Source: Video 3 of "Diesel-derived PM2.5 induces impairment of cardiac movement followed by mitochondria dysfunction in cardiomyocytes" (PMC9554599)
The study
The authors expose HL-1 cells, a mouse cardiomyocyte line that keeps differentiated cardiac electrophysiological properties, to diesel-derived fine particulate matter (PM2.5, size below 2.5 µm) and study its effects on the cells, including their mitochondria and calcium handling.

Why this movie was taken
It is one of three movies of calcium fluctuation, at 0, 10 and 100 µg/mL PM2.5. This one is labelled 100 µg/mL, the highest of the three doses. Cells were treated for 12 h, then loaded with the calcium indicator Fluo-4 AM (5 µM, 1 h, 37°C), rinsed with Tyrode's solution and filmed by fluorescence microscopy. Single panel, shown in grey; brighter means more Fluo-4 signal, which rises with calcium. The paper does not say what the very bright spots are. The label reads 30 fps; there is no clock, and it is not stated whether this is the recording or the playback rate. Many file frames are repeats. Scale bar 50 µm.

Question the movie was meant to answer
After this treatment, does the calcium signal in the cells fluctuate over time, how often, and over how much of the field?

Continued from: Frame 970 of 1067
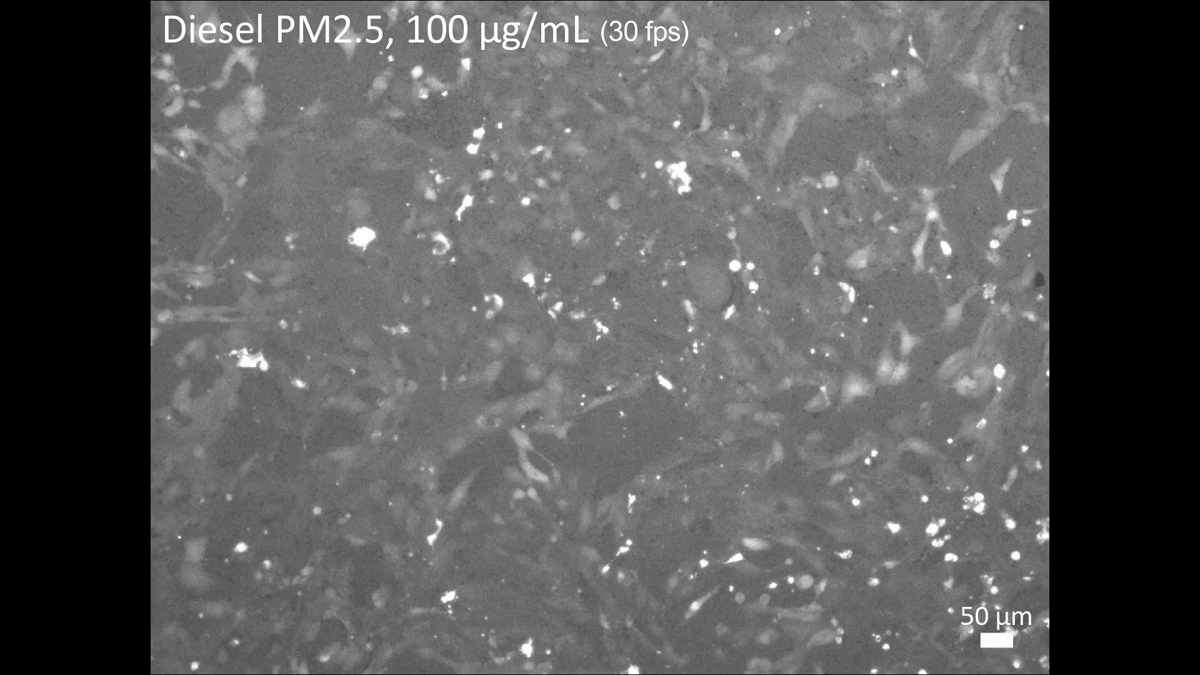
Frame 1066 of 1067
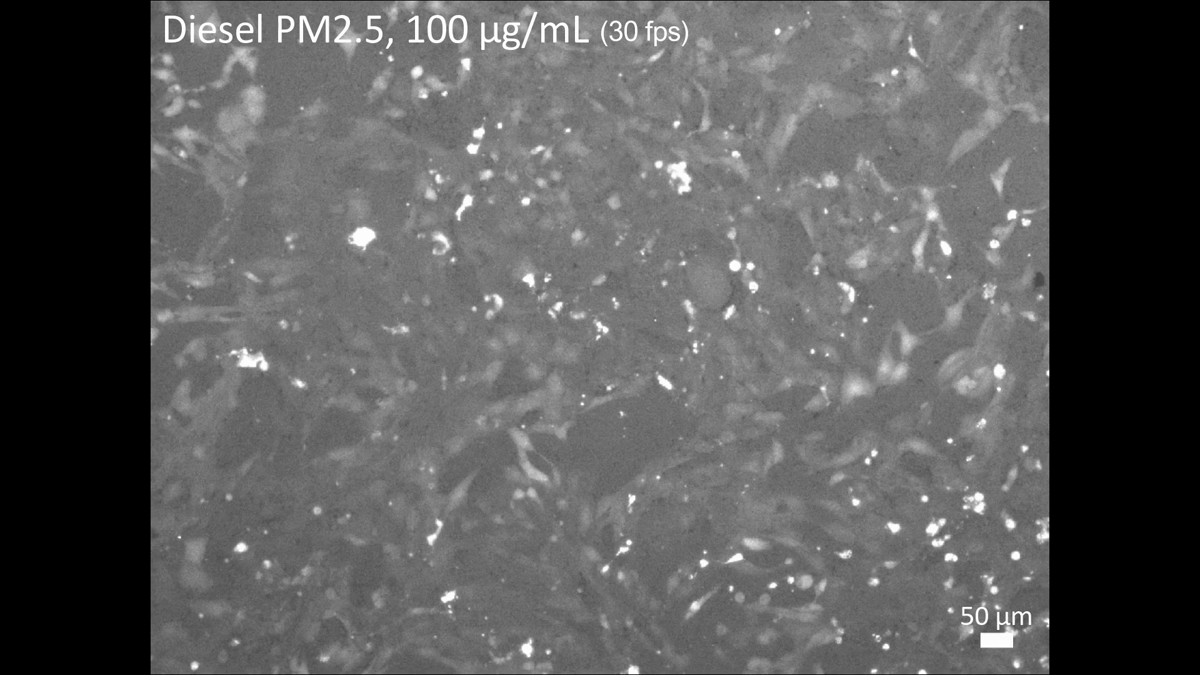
All three groups fire again before the movie ends, so beating lasts the whole recording. The upper-middle cells fire at about frames 983 and 1039, the right-edge cells at about 985 and 1033, the lower-right flat cell at about 975, 1017 and 1063, and the bright branched chain at about 987, 1019 and 1055. In the last frame the flat cell and the chain are raised while the upper-middle cells are still fading from their last beat, again with a quick rise and slower fall. The near coincidence of the upper-middle and right-edge cells here is another pass of two unlinked clocks.

Over the movie the upper-middle cells complete 19 beats at one per 57 file frames, the right-edge cells 24 at one per 44–45, and the chain about 34 at one per 32. If 30 fps is real time, that is about 32, 40 and 57 beats per minute. The intervals vary little more than the image spacing allows, so each pacemaker is regular.

One part of the large branched cell at the upper right brightens slowly toward the end without beating. The left side never shows a rhythmic signal. Whether PM2.5 split the rhythm or silenced that side needs the control.

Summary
HL-1 cardiomyocytes normally couple each action potential to calcium entry, sarcoplasmic reticulum release and then removal by SERCA and the sodium-calcium exchanger. After 12 h at the highest PM2.5 dose, part of this layer runs that cycle for the whole recording, as three separate rhythms. The upper-middle cells fire 19 times, about every 57 file frames. The lower-right flat cell and the right-edge cells share a beat about every 44 frames, and the right-edge cells fire 24 times. The chain of bright branched cells fires about 34 times, roughly every 32 frames. Each rise is abrupt, about 3–9% of the local signal, and each fall is slower.

The upper-middle and right-edge beats slide through each other, coinciding near frames 190, 415, 639, 811 and 984, as independent pacemakers would. Within the lower group the flat cell leads the right edge by about nine frames on every beat, which is conduction. The whole field brightens by about 10%, including cell-free gaps, so this is not calcium accumulation; resting signal above local background hardly changes in the beating cells. Beat size does shrink, from bleaching, dye loss or smaller release.

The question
Largely answered for this field. Calcium fluctuates regularly: about 32, 40 and 57 beats per minute in the three groups if 30 fps is real time. Rhythmic signal covers about 15–20% of the field, almost all in its middle and right; the left third is silent although cells are there. A beat of about two grey levels, a quarter of the strongest beats here, would have been found there; weaker ones could be missed.

In the untreated movie one rhythm, about every 56 frames, appears in most active patches from left to right, with a small faster patch at the upper left. At 10 µg/mL two main rhythms appear, about 44–47 and 52–54 frames apart. The rhythmic area is similar in all three, about 15–28% depending on dose and threshold. The higher dose thus goes with fragmented timing and a silent region, rather than with slower beating. One field per dose cannot prove PM2.5 caused it, and the bright bodies are also most abundant here.

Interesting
Three clocks sit side by side. Poor gap-junction coupling between patches is the likely reason, since coupled pacemakers should lock to the fastest. In other HL-1 work junctional coupling was the main determinant of conduction velocity, and the parent line is heterogeneous (PMC3938655), so patches could also differ from the start. I am very sure of the rhythms, less of the cause. Connexin staining, dye transfer and pacing one group would test it.

The delay from flat cell to right edge, across about 375 µm in a straight line, would mean roughly 1 mm/s if 30 fps is real time. A calcium signal in HL-1 cultures elsewhere travelled at 3.2 mm/s (PMC3596315). The real path may be longer and the image spacing is coarse, so slow conduction is only moderately likely. Faster voltage mapping would settle it.

Single cells show slow surges lasting about 100–250 frames, such as the small spindle cell below the chain (frames 550–650) and cells at the upper right. They fade and leave the cell in place. Similar surges occur in the untreated movie, so they are not specific to PM2.5. IP3-receptor release or calcium leak in stressed cells could explain them; IP3- or ryanodine-receptor blockers and a viability dye would distinguish these.

